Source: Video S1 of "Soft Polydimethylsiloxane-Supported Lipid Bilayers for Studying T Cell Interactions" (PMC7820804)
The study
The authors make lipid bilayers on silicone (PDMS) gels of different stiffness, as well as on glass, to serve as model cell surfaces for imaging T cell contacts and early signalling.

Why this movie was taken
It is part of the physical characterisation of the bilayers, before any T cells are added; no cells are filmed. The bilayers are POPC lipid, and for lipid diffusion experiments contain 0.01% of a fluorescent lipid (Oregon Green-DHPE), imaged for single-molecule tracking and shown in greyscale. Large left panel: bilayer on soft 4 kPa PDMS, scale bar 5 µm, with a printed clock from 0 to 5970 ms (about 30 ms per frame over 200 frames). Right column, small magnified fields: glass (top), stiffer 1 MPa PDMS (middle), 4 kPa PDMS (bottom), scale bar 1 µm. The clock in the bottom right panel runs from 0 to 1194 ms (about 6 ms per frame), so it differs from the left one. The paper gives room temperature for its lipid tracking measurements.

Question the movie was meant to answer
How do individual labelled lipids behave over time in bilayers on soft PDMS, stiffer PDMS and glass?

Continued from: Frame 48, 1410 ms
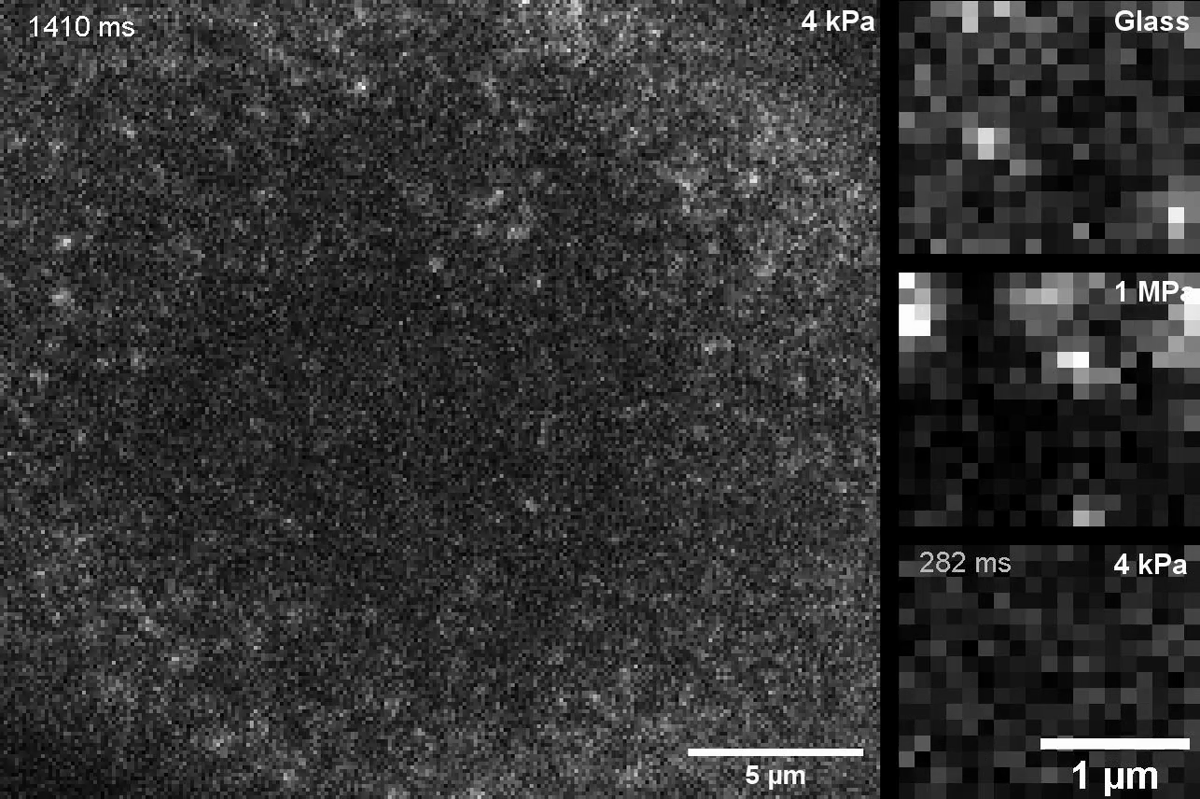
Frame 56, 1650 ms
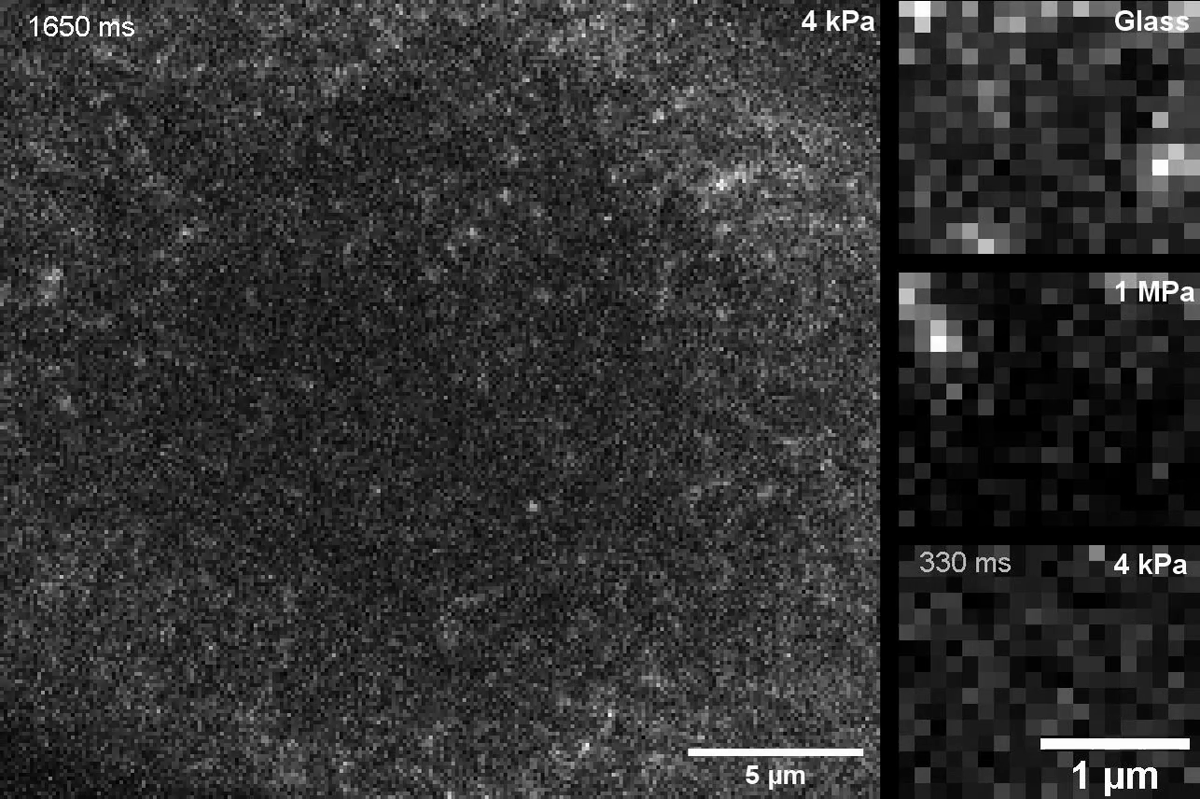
Labelled lipids on glass now give long readable tracks, confirming that the membrane is fluid there. The right-hand lipid moves about 0.35 µm between 282 and 306 ms, close to the 0.3 µm typical for 1 µm²/s, then stays within about 0.15 µm until 330 ms. The left-hand one moves about 0.3 µm by 300 ms, then lingers and dims. Brief slowing is possible, but chance could produce either pause.

On 1 MPa PDMS, two labels are resolved at upper left by 300 ms, then overlap and wander a few hundred nanometres. The upper-right group is bright at 324 ms and almost gone at 330 ms, through bleaching or exit at the nearby edge.

On wide 4 kPa, the slow label below the centre stays within about 0.3 µm from 1410 to 1650 ms, visible in every exposure, where free diffusion would give about 1 µm. Yet it lies about 0.7 µm from where it began at 0 ms. This slow creep argues against dye rigidly stuck to the gel and suits a label that diffuses roughly ten times slower than a free lipid, perhaps an aggregate or a lipid caught in a disordered patch. The small 4 kPa field shows no trackable lipid.

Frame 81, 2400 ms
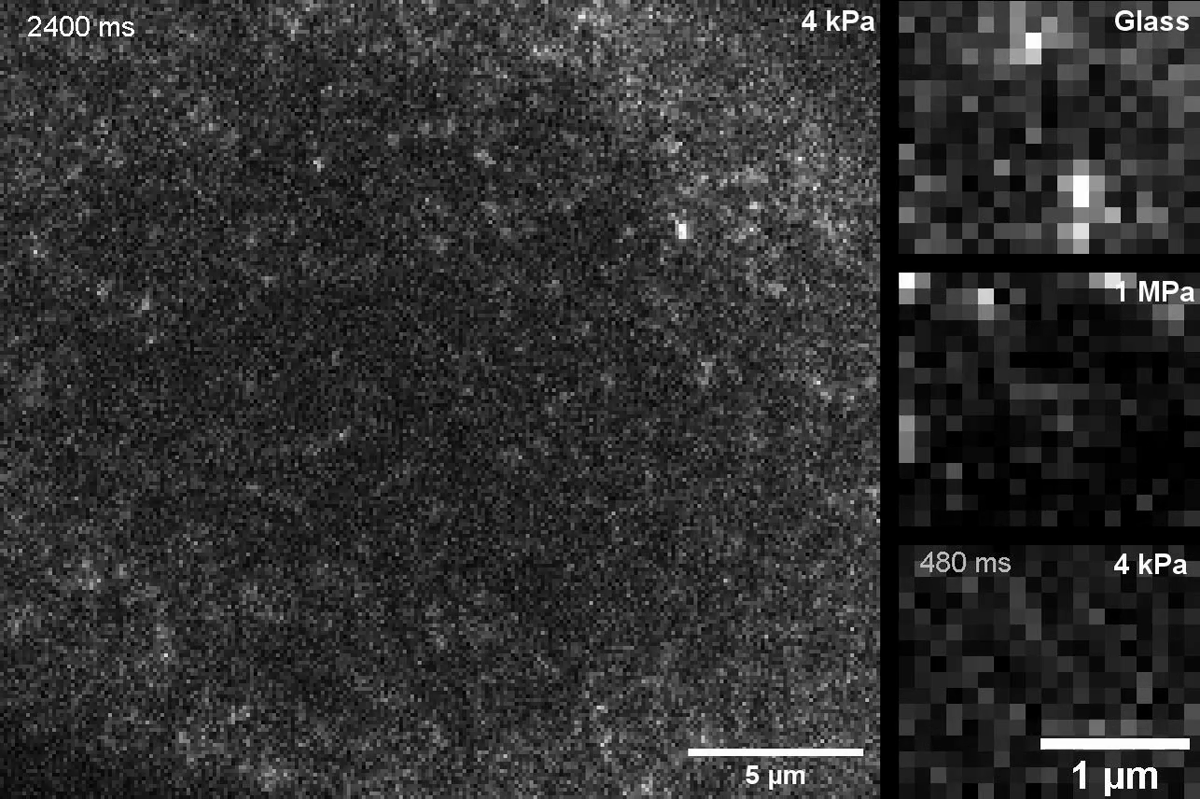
The membrane stays fluid on 1 MPa PDMS, where a label on the left moves about 0.45 µm between 354 and 378 ms and another 0.4 µm by 408 ms, close to the 0.3-0.35 µm typical at 1 µm²/s. The signals farther up by 432-456 ms may be this lipid turning back or a newcomer, since their identity is uncertain over these intervals. On glass, a lower-right lipid goes about 0.25 µm one way between 432 and 456 ms and partly returns by 480 ms, as a random walk can. The small 4 kPa field shows brief labels: one shifts about 0.3 µm between 366 and 372 ms and is gone by 378 ms.

On wide 4 kPa, one slow label replaces another. The one below the centre weakens and is last clear at 2040 ms, after two seconds of slow creep. At 1980 ms a compact label appears left of top centre within a single 30 ms exposure, with no approach visible, and then creeps only about 0.4 µm by 2400 ms, against 1.3 µm expected at 1 µm²/s. It may have landed from solution as a small vesicle or aggregate, or recovered from a dark state. Bright upper-right spots at 2280 and 2400 ms lie about 0.55 µm apart, as one free lipid could, though two are equally possible.

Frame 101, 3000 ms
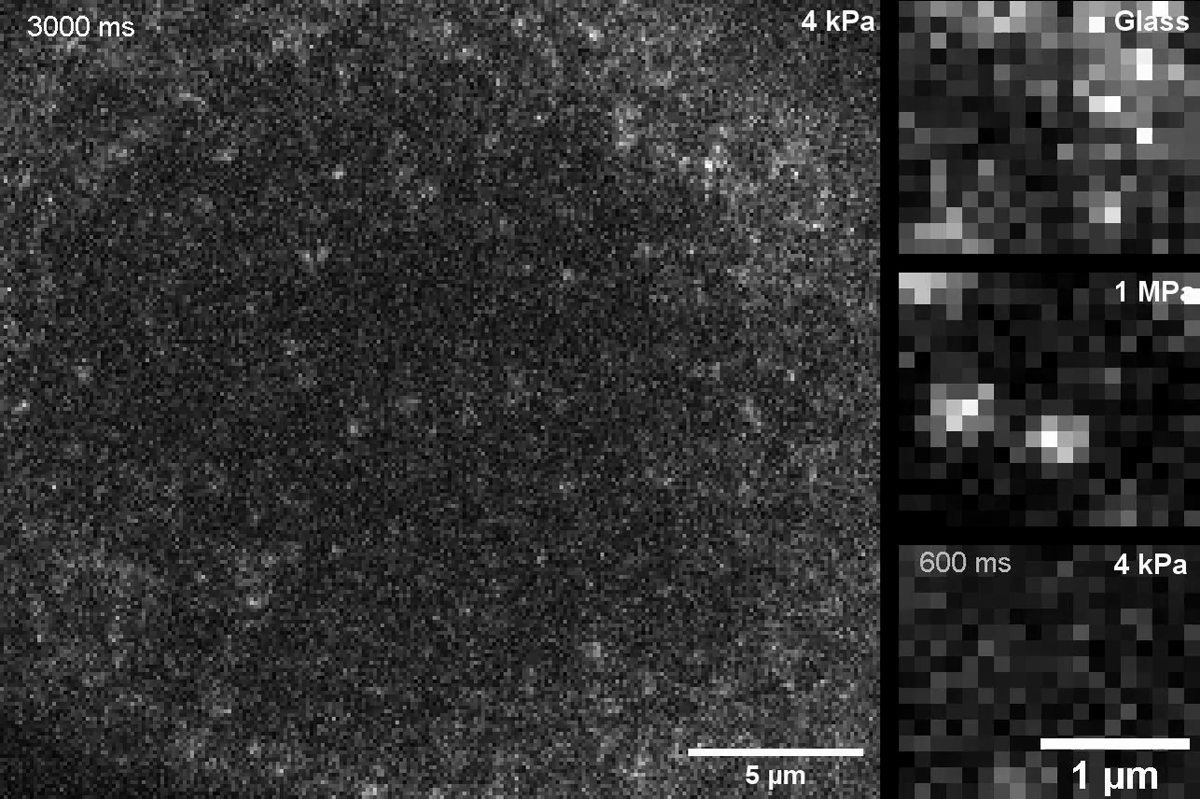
Labelled lipids keep entering and leaving these fluid membranes, and on 1 MPa PDMS the small field nearly empties before filling again. Few labels remain there from 498 to 540 ms. By 558 ms one appears at the left edge and another about 0.35 µm inside the lower edge, near enough to have diffused in. Each then moves about 0.25 µm by 582 ms and 0.1-0.2 µm more by 600 ms, close to or slightly below expectation at 1 µm²/s.

The small 4 kPa field shows labels along its upper and side margins at 540-564 ms that change place by several tenths of a micrometre between exposures and are gone by 570-582 ms, probably fast lipids crossing the edge. On glass, a lower-left label moves about 0.25 µm in 18 ms.

On wide 4 kPa, upper-right spots can be linked into an uneven path covering about 2 µm in 600 ms, compatible with one lipid at roughly 1 µm²/s, though crowding makes its identity uncertain. By contrast, the slow label left of top centre is visible in every exposure from 2400 to 3000 ms and creeps only about 0.6 µm, against 1.5 µm expected. Continuous slow movement suits a hindered label better than one fixed to the gel.

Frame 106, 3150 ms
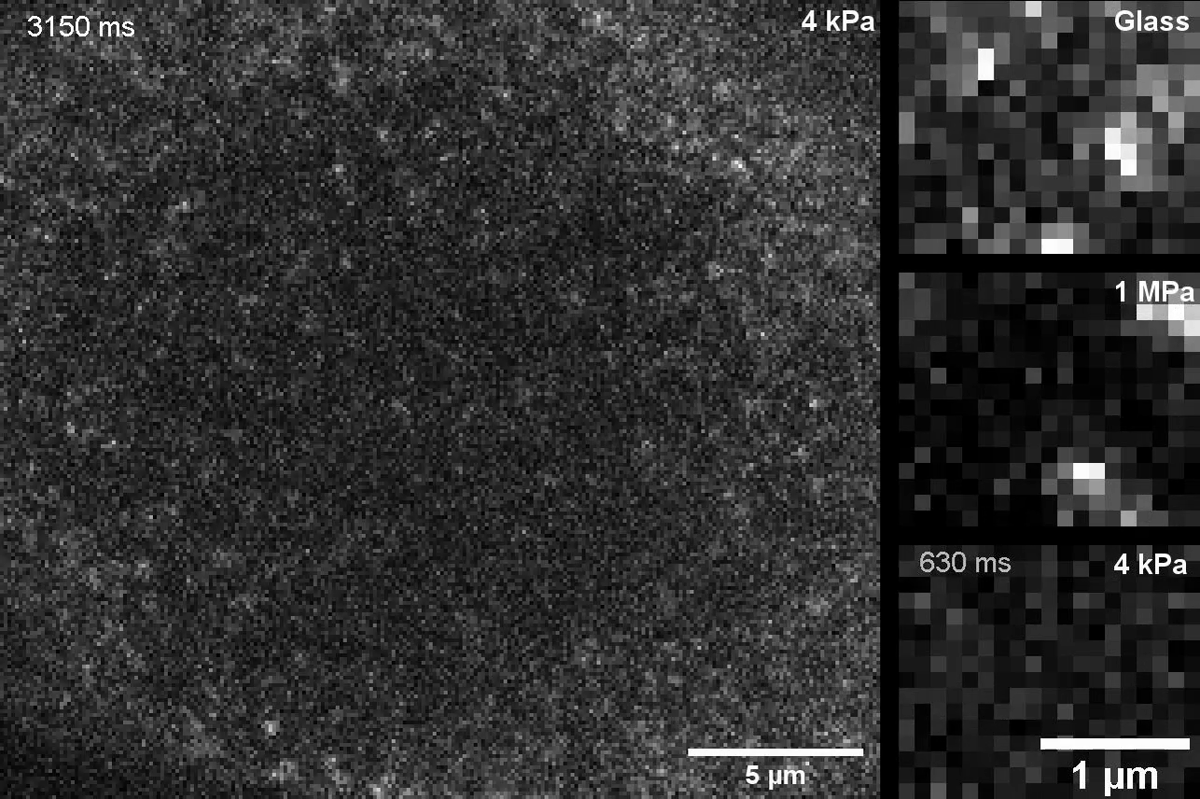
On 1 MPa PDMS, one labelled lipid goes dark while its neighbour keeps walking through the fluid membrane. The left-hand lipid dims at 606 ms with little movement and is gone by 612 ms, about 0.4 µm from the nearest edge, so its dye probably bleached or blinked off partway through an exposure. The right-hand lipid covers about 0.3 µm in 30 ms, close to the 0.35 µm typical at 1 µm²/s, while another signal appears at the lower edge.

On glass, signal on the right stays within roughly 0.25 µm for 24 ms, ordinary for that rate, though two dyes may overlap. On small 4 kPa, a lipid brightens at the lower edge at 612 ms and is essentially lost by 618 ms, probably a brief crossing.

On wide 4 kPa, spots near the left edge and at upper right each stay within about 0.25 µm for 90 ms, against 0.6 µm expected. They add candidates for trapping or adhered dye, although two short pauses could be chance.

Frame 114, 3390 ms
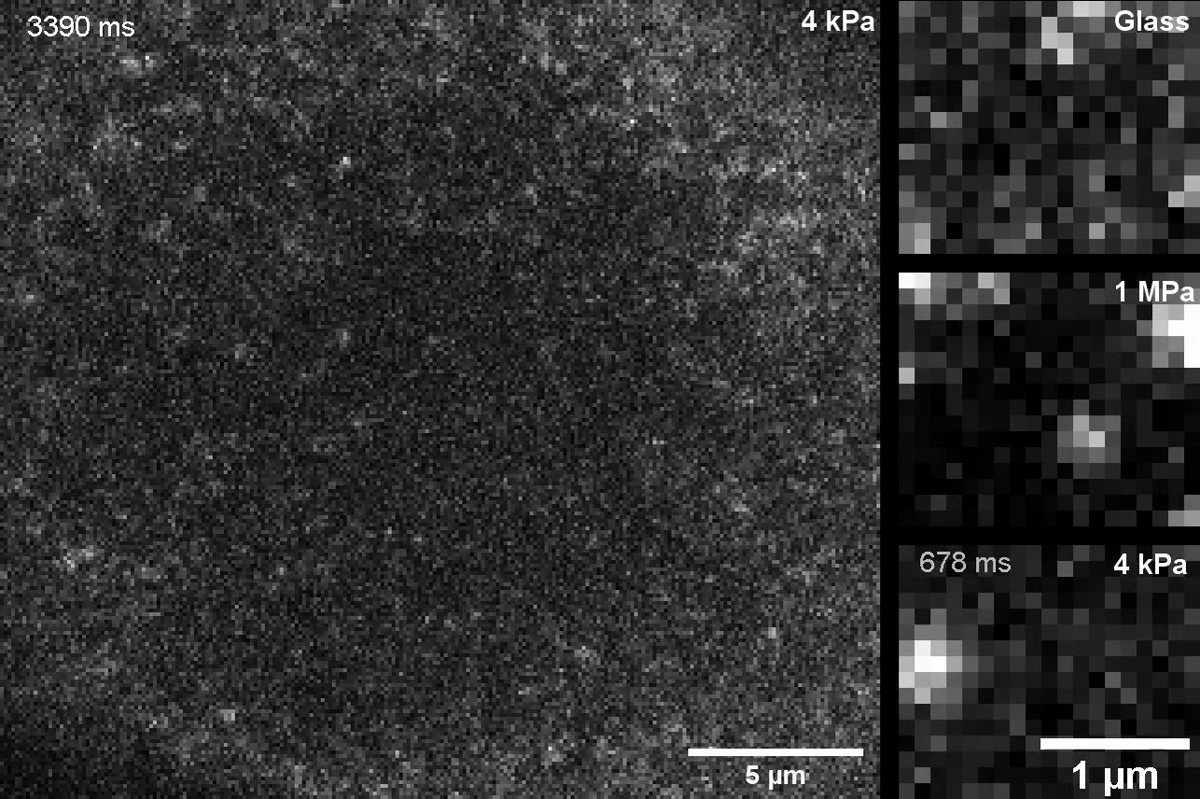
In the soft 4 kPa bilayer a bright label now comes in at the left edge of the small field at 666 ms, steps about 0.3 µm by 672 ms and 0.1 µm more by 678 ms. The mean of these steps exceeds the 0.15 µm typical at 1 µm²/s, though two steps prove little. It probably diffused in. The label seen at 642-654 ms lay over 1 µm away, too far to be the same lipid.

On 1 MPa PDMS, one lipid stays traceable for 48 ms, mixing steps of about 0.05 µm with others near 0.3 µm. It turns back repeatedly and ends only 0.25 µm away, showing how a random walk can cover much path for little net gain. On glass, an upper signal can be linked across about 0.5 µm in 48 ms, near the expected 0.45 µm, although it touches the edge at 654 ms.

On wide 4 kPa, the slow label left of top centre remains visible in every exposure and moves about 0.3 µm over 240 ms, against 1 µm expected. It is the same label as before, so its hindrance has lasted over a second. The two slow spots from 3150 ms are no longer evident, so their status stays open.

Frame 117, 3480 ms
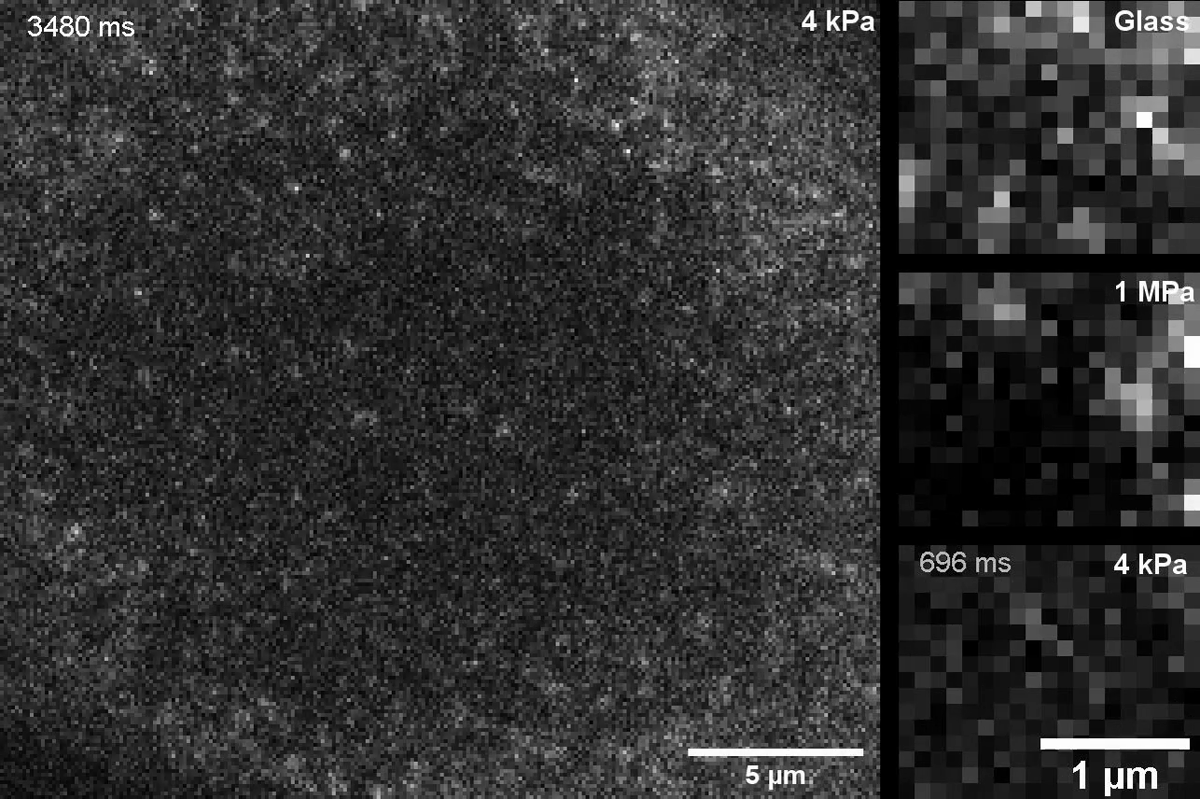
Lipids in the soft 4 kPa bilayer now come and go within a few milliseconds. In the small field, the bright lipid dims as it reaches the left edge at 684 ms, about 0.2 µm away, so it is probably leaving. A bright signal then lies about 0.7 µm away at 690 ms, too far for the same lipid at 1 µm²/s. It appears 0.4 µm inside the nearest edge and is nearly gone by 696 ms, suggesting either a dye briefly recovering from a dark state or diffusion faster than that assumed rate.

On 1 MPa PDMS, the central lipid walks about 0.4 µm toward the upper right in 18 ms, near the expected 0.27 µm, and smears in the last exposure. On glass, an upper signal stays within about 0.2 µm.

On wide 4 kPa, the spot left of top centre holds within about 0.2 µm for 90 ms, against 0.6 µm expected, strengthening the case for trapped or adhered dye there.

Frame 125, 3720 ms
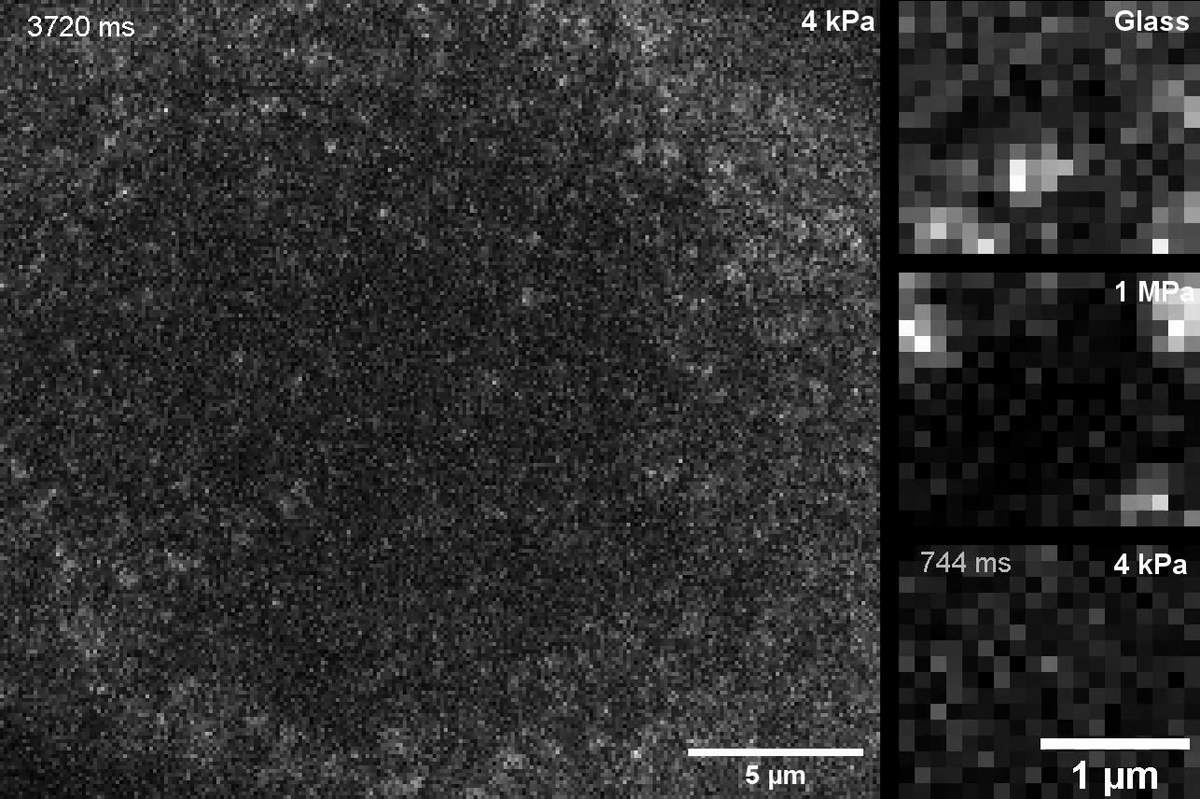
Labelled lipids keep exchanging across the field margins on 1 MPa PDMS, while glass gives another readable walk. On 1 MPa, the right-hand lipid is no longer at its former position by 702 ms, through dye loss or exit at the nearby edge. Another probably enters at the upper-left corner; from 714 to 744 ms it moves only about 0.15 µm, against 0.35 µm typical at 1 µm²/s. The upper lipid shows similarly little net movement through 726 ms, then is lost by 738 ms. Both lie at an edge that clips their signals, so trapping cannot be inferred.

On glass, a lipid probably covers about 0.3 µm between 714 and 744 ms, close to that expected value, ending stretched as motion or a second dye would produce.

On wide 4 kPa, the slow label left of top centre shifts under 0.5 µm from 3480 to 3720 ms, against 1 µm expected. It dims at 3660 ms, is undetected at 3690 ms and is back 0.2-0.3 µm away at 3720 ms. The brief gap is probably a blink or a dim exposure, with the same label still creeping. Small 4 kPa shows no trackable lipid.

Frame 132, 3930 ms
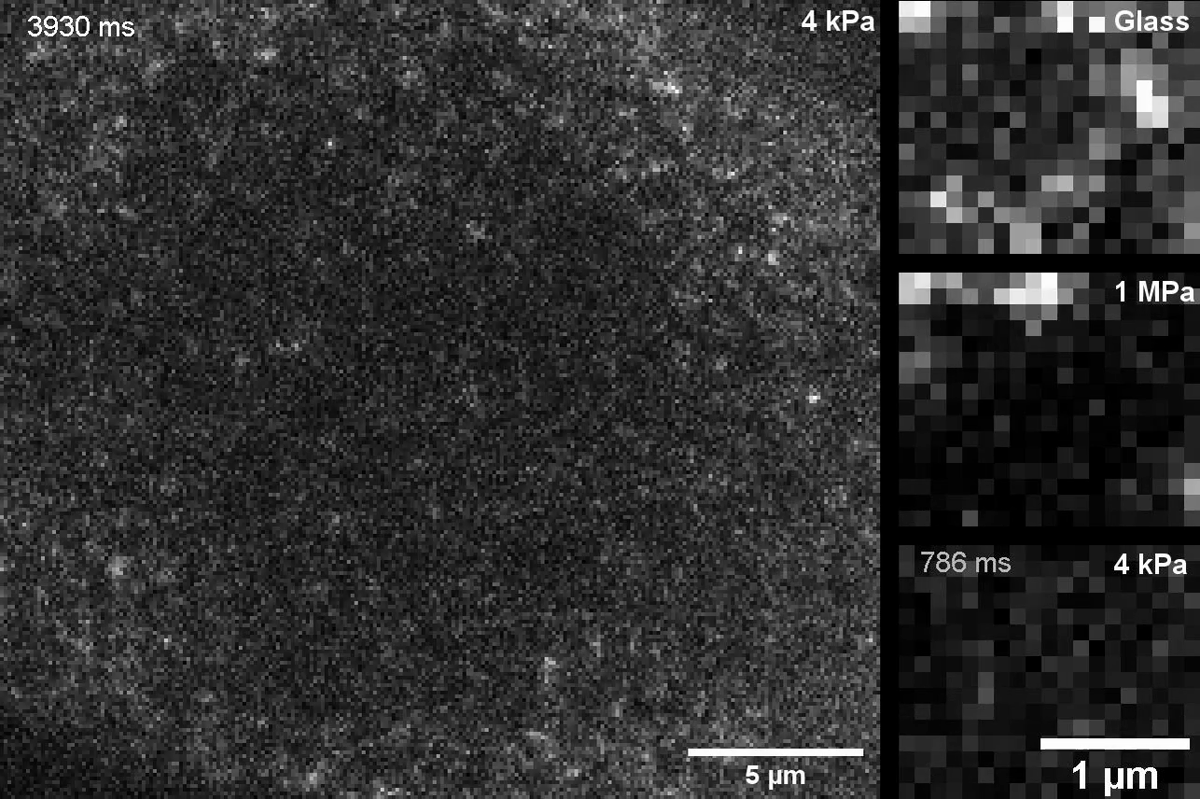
The soft 4 kPa bilayer still holds slow labels alongside mobile ones. Left of top centre, the slow label stays within about 0.25 µm from 3720 to 3930 ms, when free diffusion at 1 µm²/s would typically give 0.9 µm, and it is visible in every exposure. A spot near the centre instead moves about 0.4 µm between 3720 and 3750 ms, as a free lipid should. One near the right margin brightens by 3930 ms while shifting under 0.2 µm in 30 ms, too brief to call trapped.

On glass, the central lipid probably covers about 0.35 µm by 774 ms, as expected for 30 ms, then turns partly back. On 1 MPa PDMS, the upper-left lipid is lost by 756 ms, close enough to the edge for exit or bleaching. Signal at the upper edge by 768 ms probably marks lipids diffusing in. Small 4 kPa shows no trackable lipid.

